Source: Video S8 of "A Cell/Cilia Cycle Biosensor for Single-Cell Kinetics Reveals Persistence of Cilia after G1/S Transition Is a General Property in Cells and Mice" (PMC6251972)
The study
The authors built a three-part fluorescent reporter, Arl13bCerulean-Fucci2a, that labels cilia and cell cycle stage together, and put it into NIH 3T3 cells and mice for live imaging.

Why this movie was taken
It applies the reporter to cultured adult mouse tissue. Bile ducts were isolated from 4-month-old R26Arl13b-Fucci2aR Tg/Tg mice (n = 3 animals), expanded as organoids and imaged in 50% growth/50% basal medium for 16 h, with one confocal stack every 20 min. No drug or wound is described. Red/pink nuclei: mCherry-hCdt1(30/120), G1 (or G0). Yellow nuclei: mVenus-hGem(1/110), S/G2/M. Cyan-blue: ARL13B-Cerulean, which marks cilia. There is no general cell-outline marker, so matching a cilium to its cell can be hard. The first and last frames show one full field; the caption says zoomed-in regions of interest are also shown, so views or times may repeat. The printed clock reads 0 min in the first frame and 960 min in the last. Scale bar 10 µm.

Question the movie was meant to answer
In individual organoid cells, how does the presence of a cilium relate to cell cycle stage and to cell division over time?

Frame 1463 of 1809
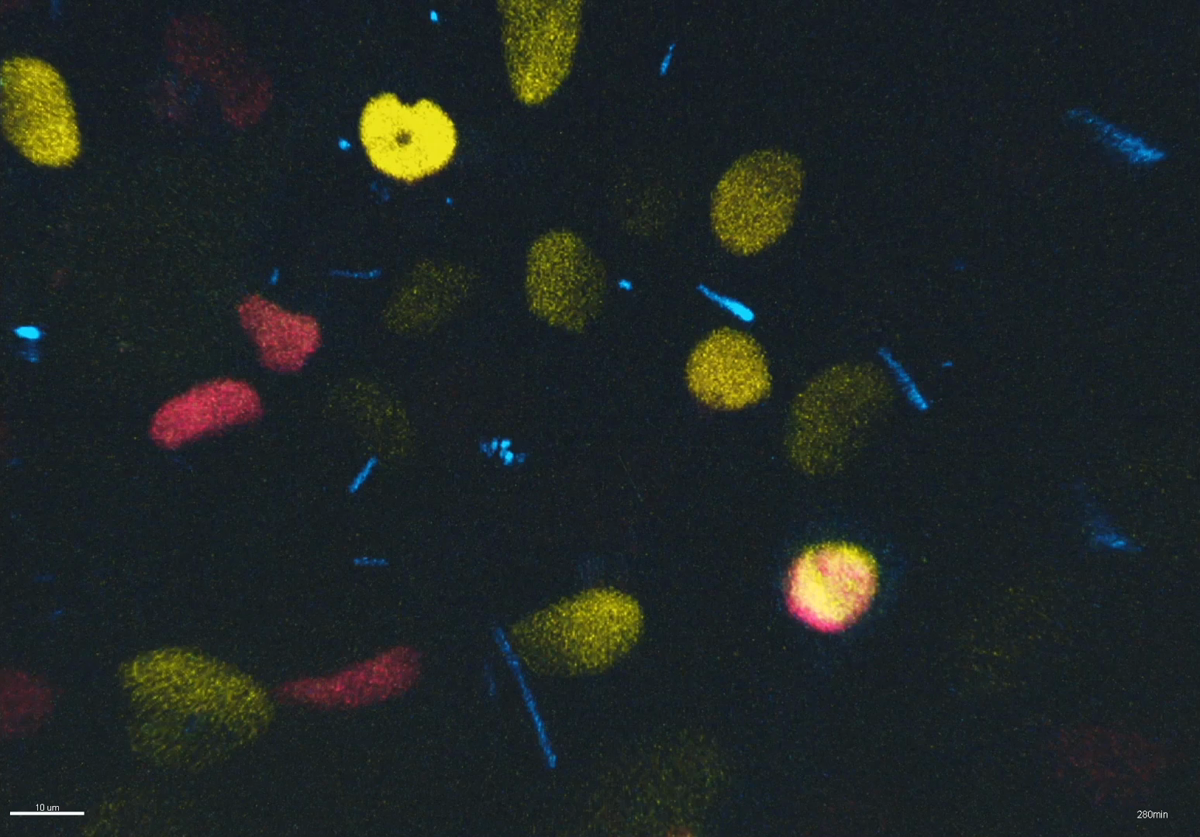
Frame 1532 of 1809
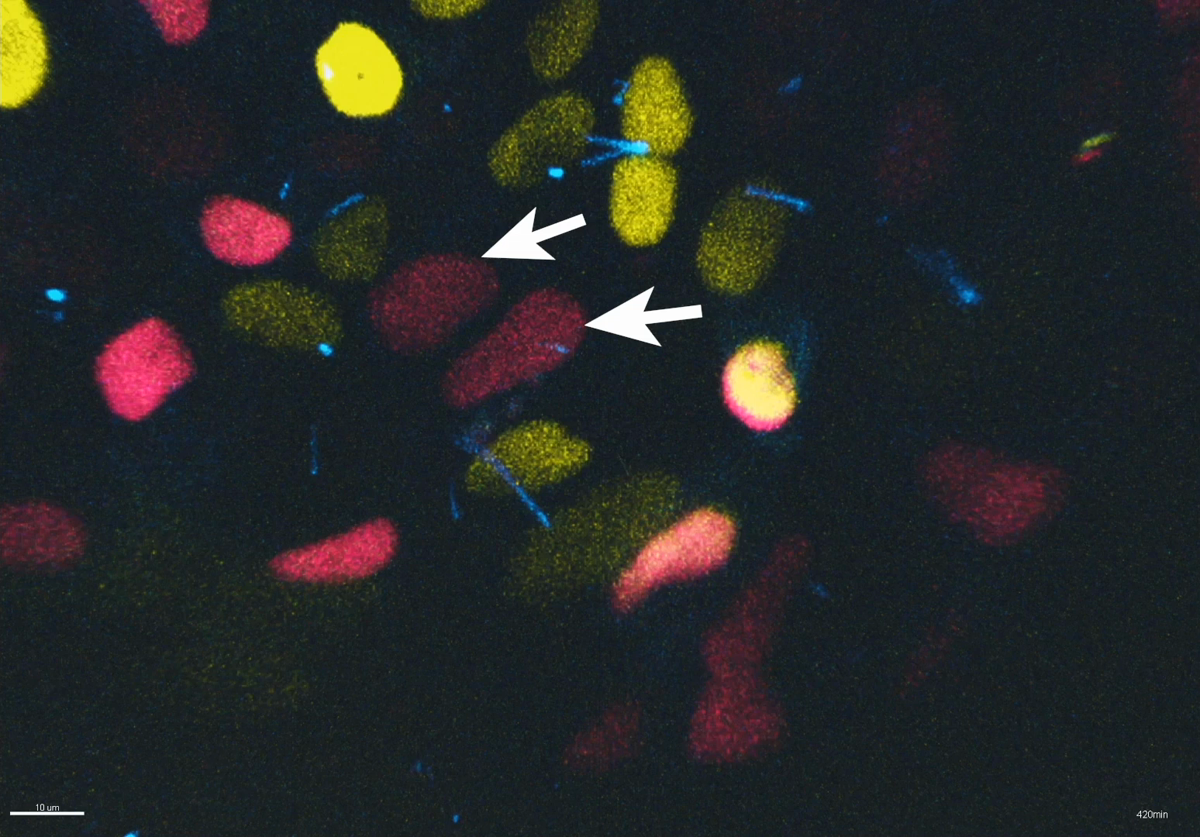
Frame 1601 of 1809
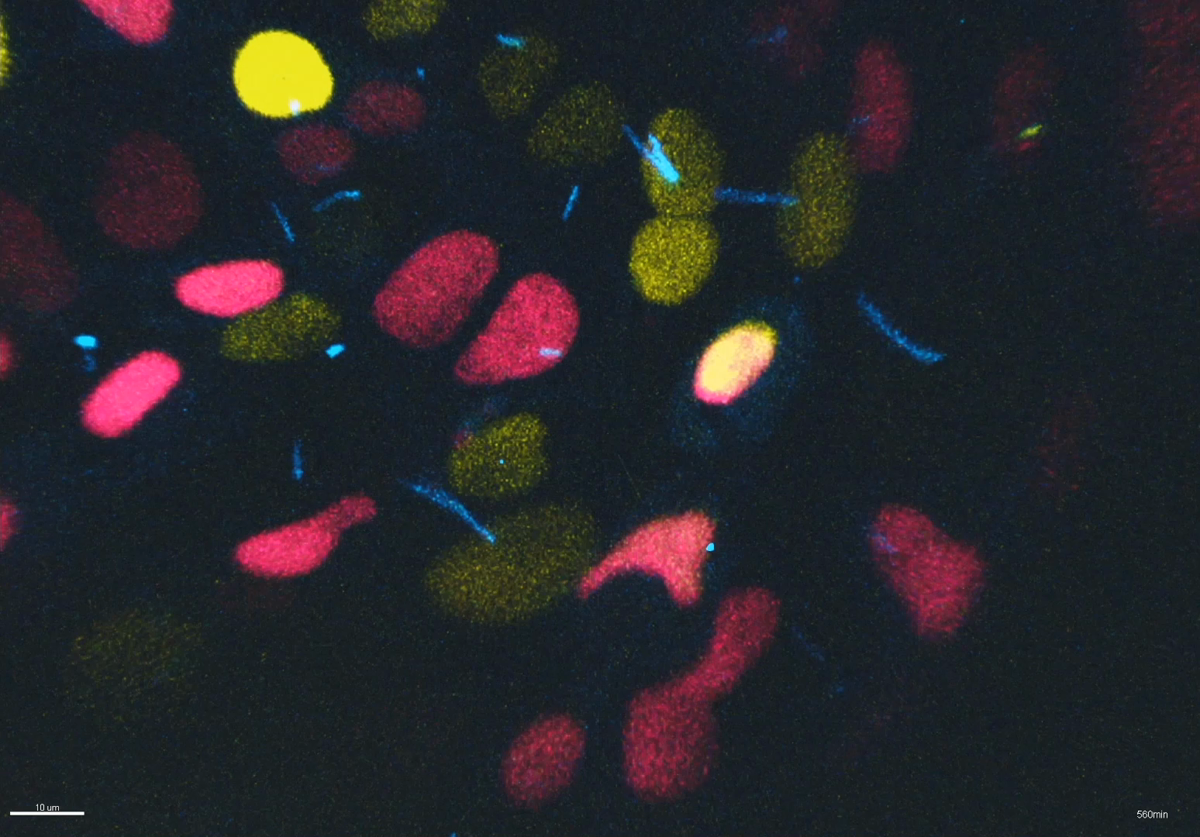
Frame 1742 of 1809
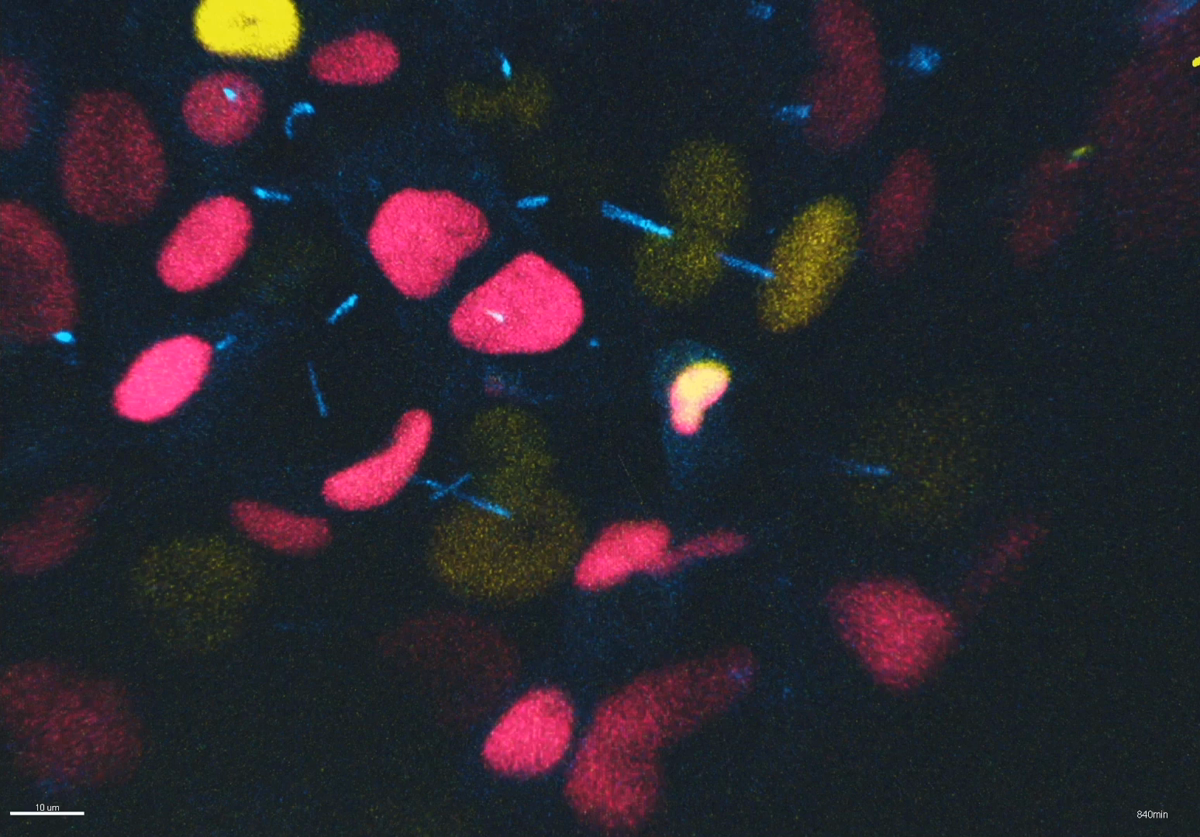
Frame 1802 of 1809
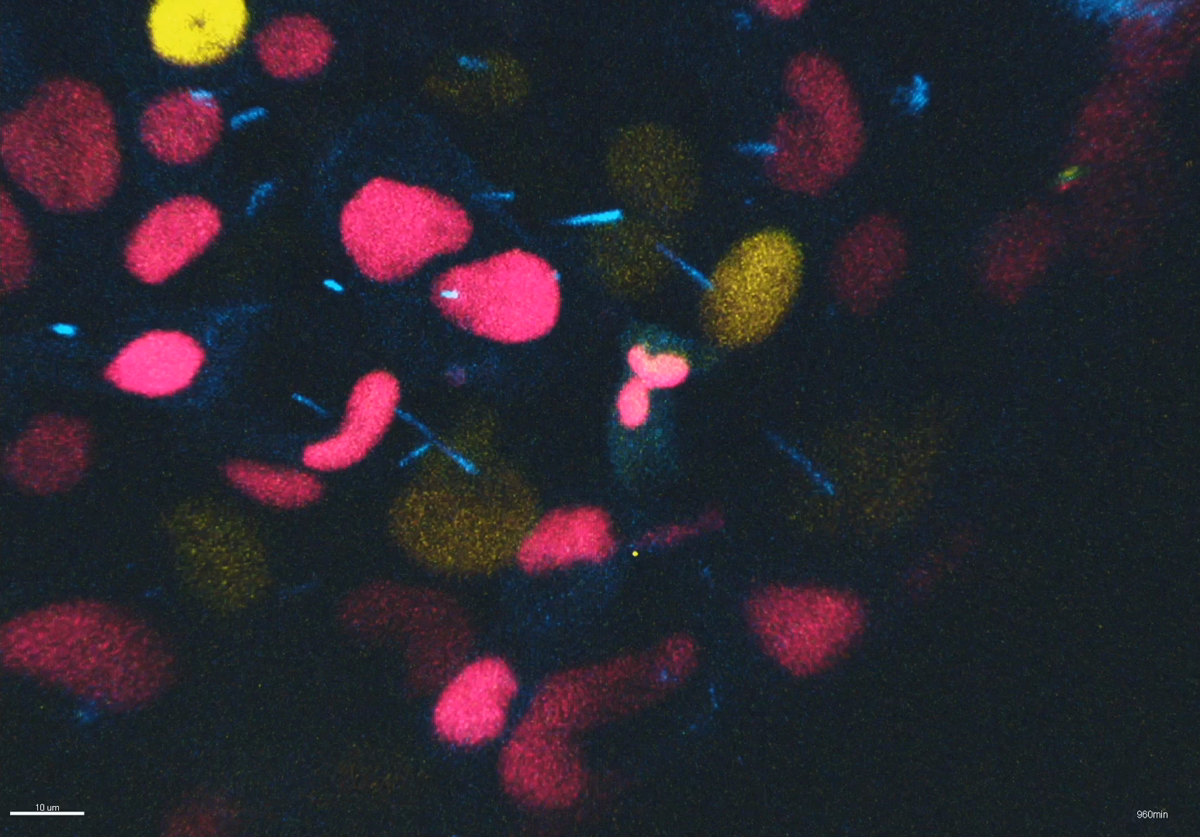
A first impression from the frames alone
The two synchronous nuclei with paired cilia may be one binucleate, biciliated cell. Seen: two hCdt1 nuclei start well apart (roughly 25-30 µm between centres), gain hGem in step between about 140 and 280 min, then come together and touch by about 400 min. Two ARL13B rods lie between them from the start and for most of the movie fan out from one nearly shared base. Inference: the notes read this as two sister cells. One cell with two nuclei would explain the synchrony, the nuclear contact and the common ciliary base together, because a failed cytokinesis leaves two older centrioles that can each build a cilium in shared cytoplasm. Sister cells with cilia facing each other at a common border remain possible. If binucleate, the cell would show that tetraploid cholangiocytes can enter S phase with two clustered cilia.

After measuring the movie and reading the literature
Two nuclei, two cilia, one base: one cell?
In a live mouse bile-duct organoid, two nuclei that enter S phase within about 20 minutes of each other flank two cilia that stay joined at the base for 16 hours, but without a cell-outline marker the movie cannot tell one two-nucleus cell from two neighbouring sister cells.

The movie cannot show whether this pair is one cell: there is no membrane, junction, basal-body or cytosol-exchange marker, and no failed division was filmed. What follows weighs indirect evidence from one pair in one organoid.

The observation itself holds. Two hCdt1 nuclei lie 25-31 µm apart from 20 to 260 min, gain hGem between about 140 and 300 min with a lag of at most one 20-minute frame, and touch in projection from about 360 min at 11-12 µm. Two ARL13B rods form a V whose angle varies from about 22° to 66°, while the apex stays joined for 16 h. The base is unresolved below 1-2 µm and looks blunt at 600 min.

Three measurements go against the one-cell reading. Before compaction the nuclei are spaced like ordinary neighbours: 22.9 µm against a median of 23.3 at 0 min, and 28.0 against 27.1 at 160 min. Compaction also draws other nuclei together, although four of five tracked neighbours changed little, and 3-6 other nuclei at most late time points sampled have a neighbour within 12 µm. At least two other cells enter S in the hours before. Nuclear contact and synchrony are therefore weak evidence.

What remains is the joined base. Elsewhere, crossing cilia meet as a transient X, and the arrowed sister nuclei show no shared-base V. A second clear V persists in the overview, but its rods lie parallel and about 2 µm apart in one frame, which shows that such a V can have two bases. Its nuclei could not be followed, so it supports neither reading. A third is only faint.

I put one binucleate or incompletely separated cell at about 50%, two sister cells at about 45%, and others at 5%. Y-27632 in the growth medium could favour cytokinesis failure, but this is untested.

The source paper prints this pair in Figure S7H as an example of ciliated S/G2/M cells and does not discuss it; Figure 6 shows ependymal cultures only. Live work on RACGAP1 knockdown already shows extra cilia after cytokinesis failure, and contacts between cilia of neighbouring cholangiocytes are known. If the one-cell reading is right, what is new is one cholangiocyte example followed from G1 into S/G2, with its cilia clustered. A membrane or ZO-1 marker with gamma-tubulin in 3D would decide it.

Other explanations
1. Two sister cells with basal bodies close to a shared border, about 45%. For: neighbour-like early spacing; sisters can be synchronous; nearby cholangiocyte cilia touch, and MDCK daughters can form cilia contacts with each other; the second V briefly has separated rods. Against: contact here is basal and was never seen to open in 16 h, whereas published contacts start tip-to-shaft, and polarised epithelial centrosomes are described as docked at the apical centre.

2. One mononucleate cell with two cilia, or a branched cilium, beside an unrelated neighbour, about 5%. The rods vary independently in angle and length and have similar calibre, which argues for two cilia.

3. Delayed abscission is counted within the leading reading because it cannot be separated from it here.

4. Projection or compression artefact: unlikely for two rods, which persist through refocusing and rotation; but z distance between bases is unknown.

5. Nuclear approach and synchrony as proof of one cell: not accepted. From 280 to 400 min the pair's distance ratio is 0.51; five other tracks give 0.61, 0.96, 0.99, 1.00 and 1.17, so compaction is local and uneven. A ring-shaped nucleus reached G/R 0.5 at about 120-140 min and another nucleus had 0.73 at 180 min, against about 210-230 min for the pair.

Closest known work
PMC10952936 (opened, passages) is nearest: RACGAP1 knockdown in mIMCD3/RPE1 causes abscission failure and multinucleate cells with two or more cilia, partly seen live. Same: retained older centrioles each ciliate. Left as new, only if this pair is one cell: an adult cholangiocyte organoid without a directed knockdown, clustered cilia, and S entry followed with a cell-cycle reporter.

PMC3541541 (opened, passages): nearby cholangiocyte and MDCK cilia make long-lived contacts, including between daughters. Differs: contacts start tip-to-shaft, not at a shared base. If this pair is two cells, this is the nearest known result.

PMC7873843 (opened, passages): midbody-remnant route to cilium formation, background for the sister-cell rival.

PMC5125678 (search result only): TGFbeta-induced binucleation, in hepatocytes.

PMC6251972 (source, opened): shows the pair without comment. My ten title/abstract searches found no paper on binucleate biciliated cholangiocytes.

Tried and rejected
Simple nearest-neighbour tracking lost the nuclei after the first frame and was replaced by anchored tracking. An automatic solidity test for V-shaped objects missed the target V in many overview frames where it is visible, so its counts are not used as evidence of absence. The G/R lag between the nuclei was not used against shared cytoplasm, since display clipping of the dimmer nucleus could explain it. Nuclear approach and synchrony were tested as support for one cell and downgraded. A candidate pair near (500,560) was rejected: its cilia cross as an X. The faint third V and the red stacked nuclei at the edge were too blurred to count. The second V is no longer offered as a second binucleate cell: its nuclei are visible only dimly at the start and its rods are seen parallel and apart in frame 345. Late dimming was not read as hGem loss, because focus can explain it.

